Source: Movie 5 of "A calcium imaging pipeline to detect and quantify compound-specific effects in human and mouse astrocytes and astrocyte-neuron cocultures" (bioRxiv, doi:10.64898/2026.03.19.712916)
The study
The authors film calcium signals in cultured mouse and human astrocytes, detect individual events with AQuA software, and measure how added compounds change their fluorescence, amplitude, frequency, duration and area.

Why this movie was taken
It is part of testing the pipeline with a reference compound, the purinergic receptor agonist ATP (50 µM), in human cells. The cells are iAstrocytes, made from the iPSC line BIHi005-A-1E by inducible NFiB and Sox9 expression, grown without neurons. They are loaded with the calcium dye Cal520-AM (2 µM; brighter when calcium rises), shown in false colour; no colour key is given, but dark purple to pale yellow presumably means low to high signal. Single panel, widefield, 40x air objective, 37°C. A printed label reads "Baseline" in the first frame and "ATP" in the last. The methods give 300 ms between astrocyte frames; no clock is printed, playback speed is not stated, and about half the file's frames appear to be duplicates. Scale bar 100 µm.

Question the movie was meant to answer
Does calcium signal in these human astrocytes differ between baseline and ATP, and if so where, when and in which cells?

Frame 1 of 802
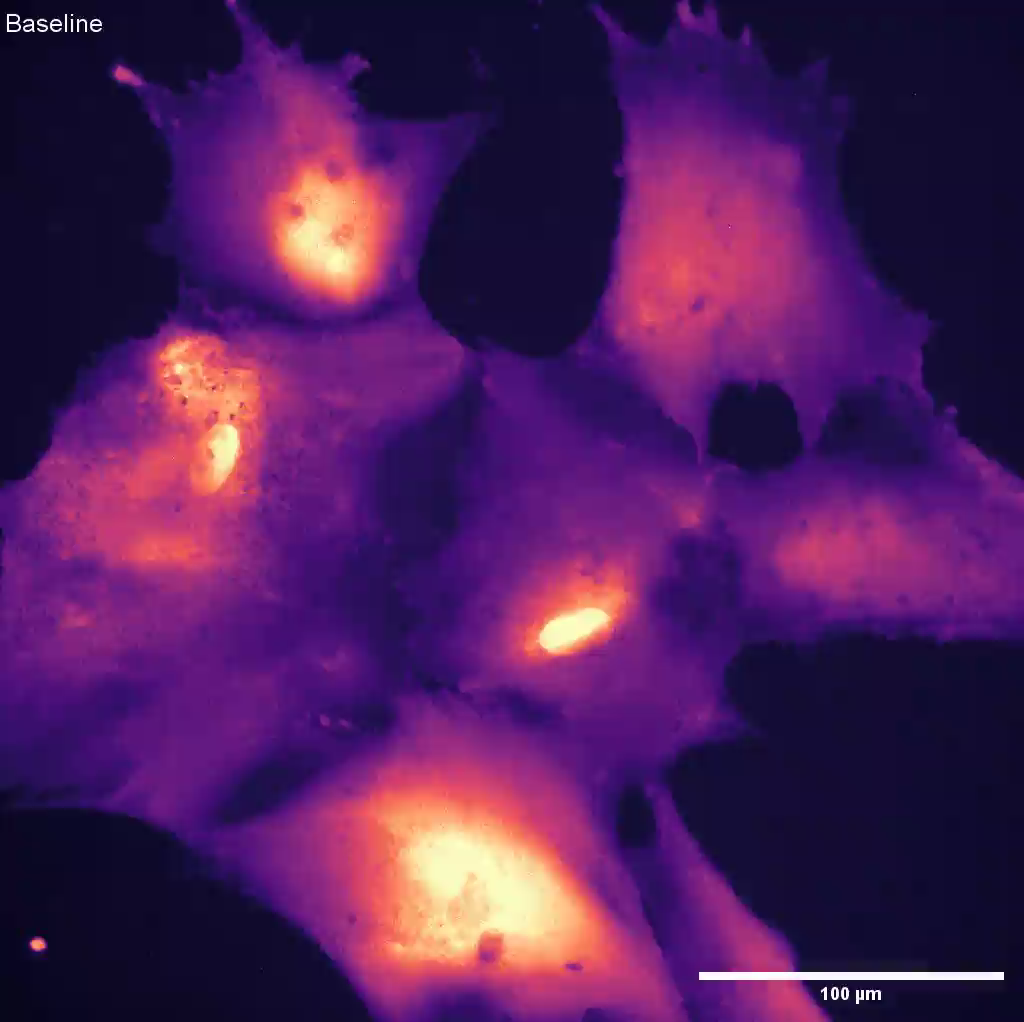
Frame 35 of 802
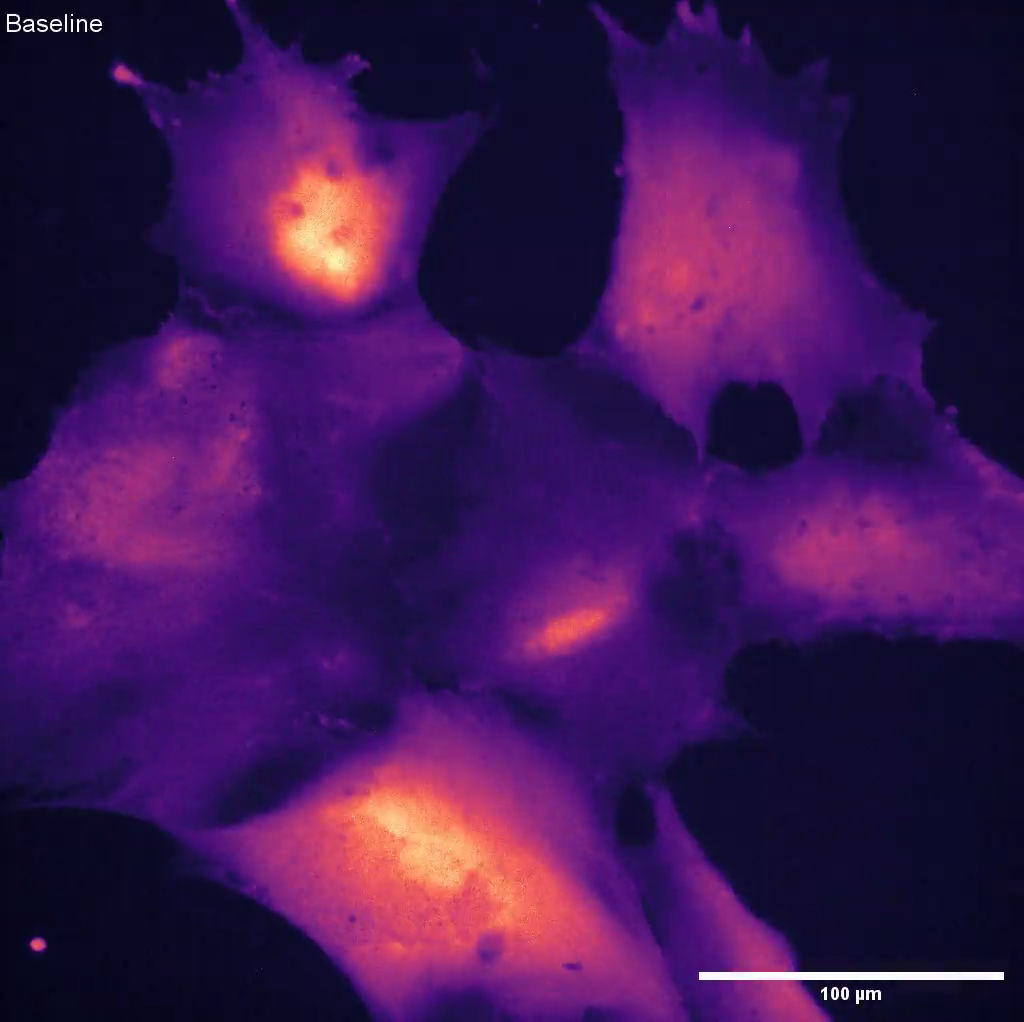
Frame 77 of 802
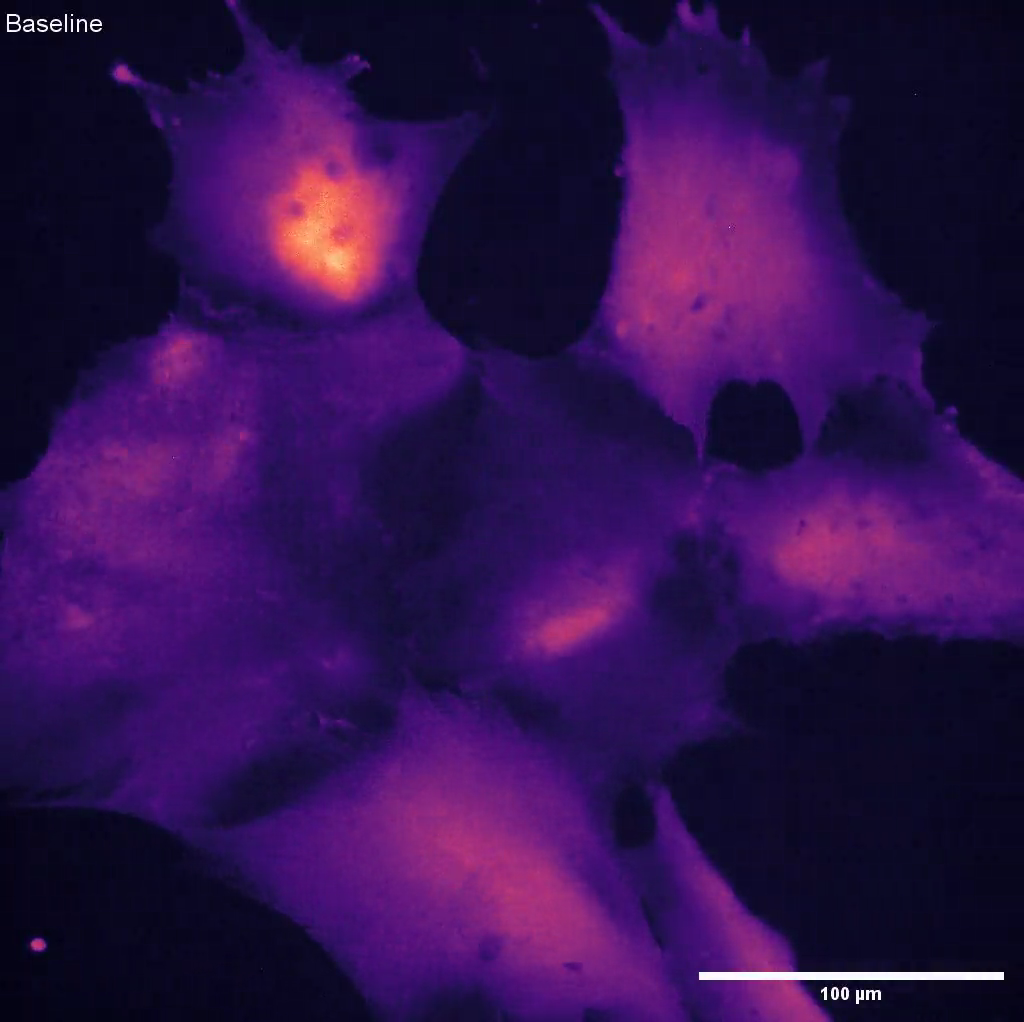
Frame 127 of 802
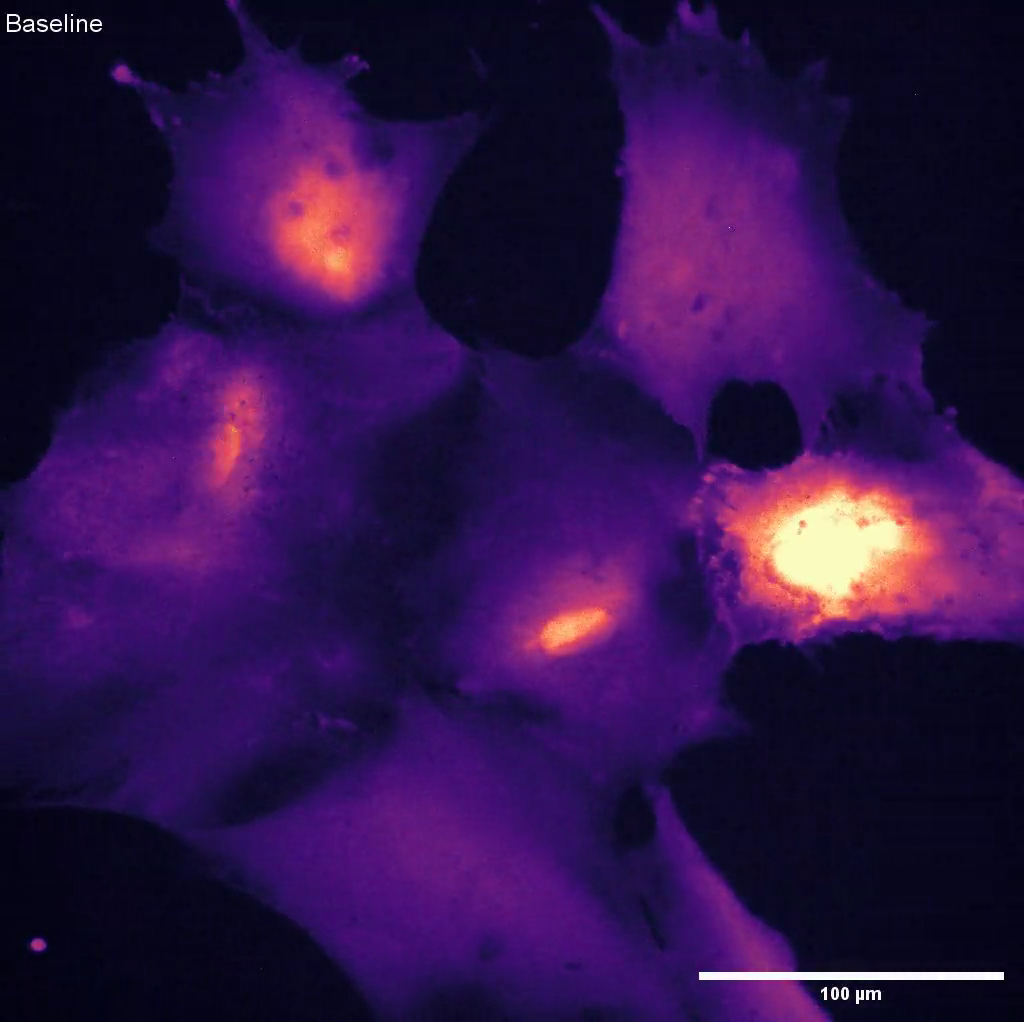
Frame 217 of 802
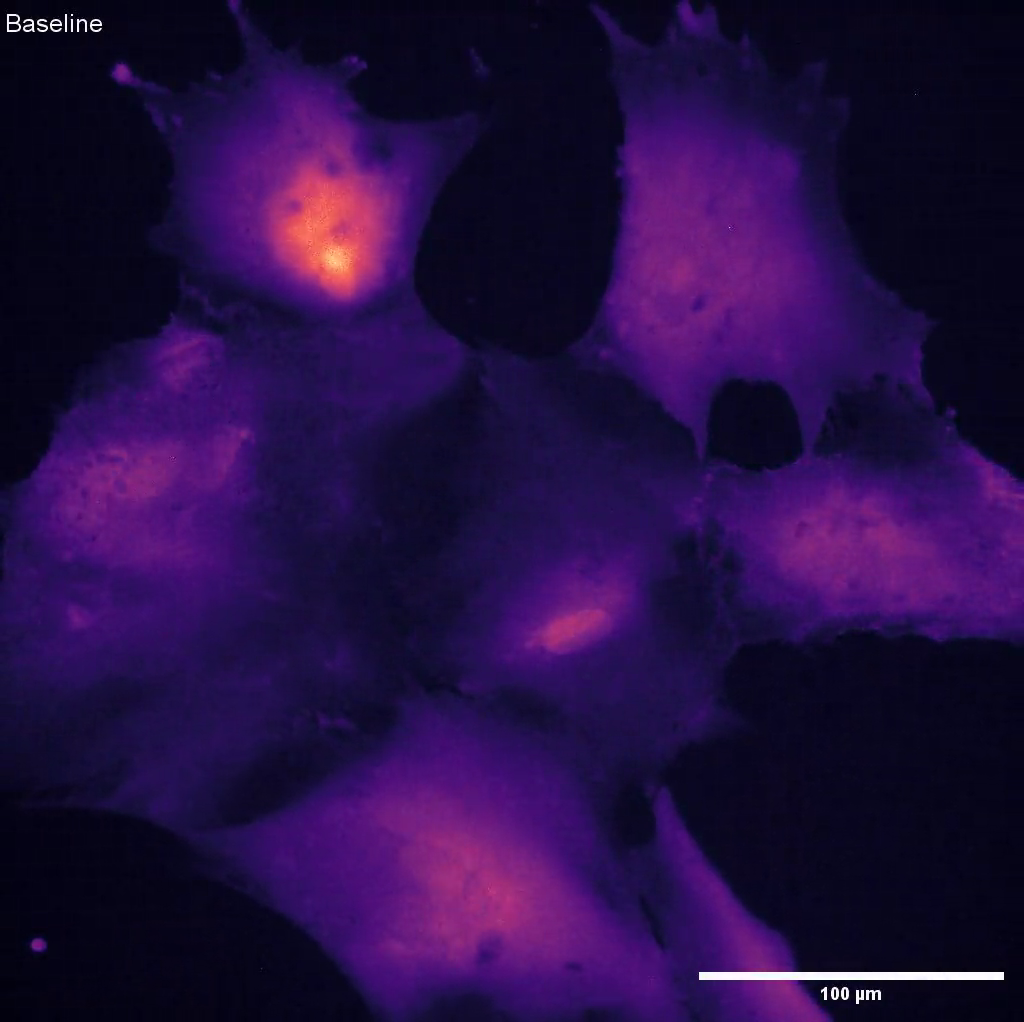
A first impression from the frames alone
A very regular calcium oscillator with a period of about 3 s in a single astrocyte. Seen in the earlier notes: repeated cycles at about 3-3.5 s through baseline, nuclear area first and upper edge later. Established knowledge: somatic astrocyte calcium oscillations usually take many seconds to tens of seconds, so this is fast. Crossing about 30 µm in 0.3-0.5 s is also quick for an IP3-receptor wave, although 300 ms sampling makes the speed uncertain. Inference: very fast refilling, rhythmic plasma-membrane influx, or several sites firing at staggered times rather than one travelling wave.

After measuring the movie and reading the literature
Rhythmic calcium waves in one unstimulated human astrocyte
One of six measured human astrocytes produces a fairly regular calcium wave from a spot beside its nucleus before any drug is added, but probably about every 6 to 7 seconds rather than every 3; what drives it was not tested.

What could not be tested comes first. No blocker, calcium-free or voltage data exist for this cell, no other file shows iAstrocytes, and no printed clock exists. Mechanism and repeatability therefore stay open.

What is seen: in baseline, 1 of 6 measured cells, the left-hand one, has a fairly regular calcium rhythm. Its nuclear area gives 17 peaks with a mean interval of 11.2 distinct frames and CV 0.13. The upper edge agrees (CV 0.17, one gap), but body (0.25) and lower rim (0.38) are less regular and miss cycles. Only about 62% of spectral power is in the main band. It is not a lamp or compression effect: correlation is 0.01 with background, -0.12 to 0.08 with four other cells, and 0.65 with its own upper edge.

The order also holds. The upper edge follows in 15 of 17 cycles and the body in 14 of 16. Against a fixed wave, the upper-edge lag shrinks with time and two middle cycles are reversed. The averaged phase map spreads outward from a site about 16 um from the nuclear ROI centre; filtering and widefield blur add to its smoothness. The same map after ATP was unusable.

The period of about 3 s is probably wrong by a factor of two. Each segment has about 401 file frames; at 300 ms that is 120 s, matching about 115 s plotted plus trimmed frames. The first reader appears to have counted 300 ms per distinct frame, hence half the time. Fig 8A shows this field, and '+10s' resembles frames 455-467, not frame 494. Fig 8J against Movie 6 agrees. These matches are by eye. Two things do not fit: the '-10s' panel could not be placed, and Movie 4 matches neither time base. With 0.6 s between distinct frames the period is about 6.7 s and spread about 27 um/s, ordinary for calcium release (established knowledge). Very fast refilling then loses its support; membrane influx is less likely but not excluded.

A weaker rhythm, 10 peaks at 13.1 distinct frames, appears late after ATP. A scan of Movies 2, 3 and 6 found nothing comparable, but its control was weak.

The paper plots many spontaneous iAstrocyte events; the passages found report no periodic cell. Fig 9, CPA on iAstrocytes, was not opened. Regular pacemaker oscillations are known in human NT2 astrocytes at a mean 93 s. What is left as new is one faster example in one cell: modest interest, and a warning to check the time base.

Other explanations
(1) True 3 s period, about 15%: needs 0.3 s per distinct frame. For it: the Fig 8A '-10s' panel could not be placed, and Movie 4 fits neither time base (about 430 file frames to the label change is 215 s at 0.5 s per file frame or 108 s at 0.5 s per distinct frame, against about 165 s plotted). Against: recording length, '+10s' and '+40s' panels. (2) Rhythmic membrane influx or voltage pacemaker, about 20%: no blocker, calcium-free or voltage test exists; slow spread from an internal site argues against a whole-membrane event. (3) Several sites firing in sequence, about 8%: variable and twice reversed lags favour it; the smooth averaged phase map is against, but averaging and blur would hide it. (4) Illumination, focus or codec, under 3%. (5) Aliasing of a faster rhythm, about 3%: about 11 samples per cycle with resolved rise and fall. (6) Two overlapping or binucleate cells: more than one oval nucleus seems visible at frame 427; this affects the word 'one cell'.

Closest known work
Nearest, PMC3342170 (opened): human NT2 astrocytes often show regular 'pacemaker' spontaneous calcium oscillations (autocorrelation), and ATP raises the number oscillating. Same: human stem-cell-type astrocytes, spontaneous rhythm. Differs: mean interval 93 s over 108 cells, shown in coculture. Left as new: one faster example (6-7 s, or 3 s) with a visible start site. PMC3893197 (opened): striatal astrocyte oscillations need IP3 receptors, store calcium and mGluR5; transients up to about 200 s, in slices. PMC8037646 (opened): mouse cortex in vivo, 0.19 events/min/cell at baseline and 0.66 after spreading depolarization. PMC9287681 (abstract only): functional Sox9/Nfib astrocytes converted from fibroblasts; no period in the abstract. Six searches only.

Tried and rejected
Placing the Fig 8A -10 s panel: failed. Matching Fig 8B to this field: failed. Movie 4 as a clock: fits neither time base. Drift at frame 401: implausible estimate, discarded. Late-ATP phase map: lags reach the wrap limit, r = 0.20; no site or speed claimed, so a fixed site is not shown across both segments. Far-left lag (99 filler value) not used. Other-movie scan kept only as weak evidence because its control was not localised to this cell. Corrections to my first version: late-ATP mean interval is 13.1, not 12.9; six searches, not seven; the scan was not shown to recover this cell.

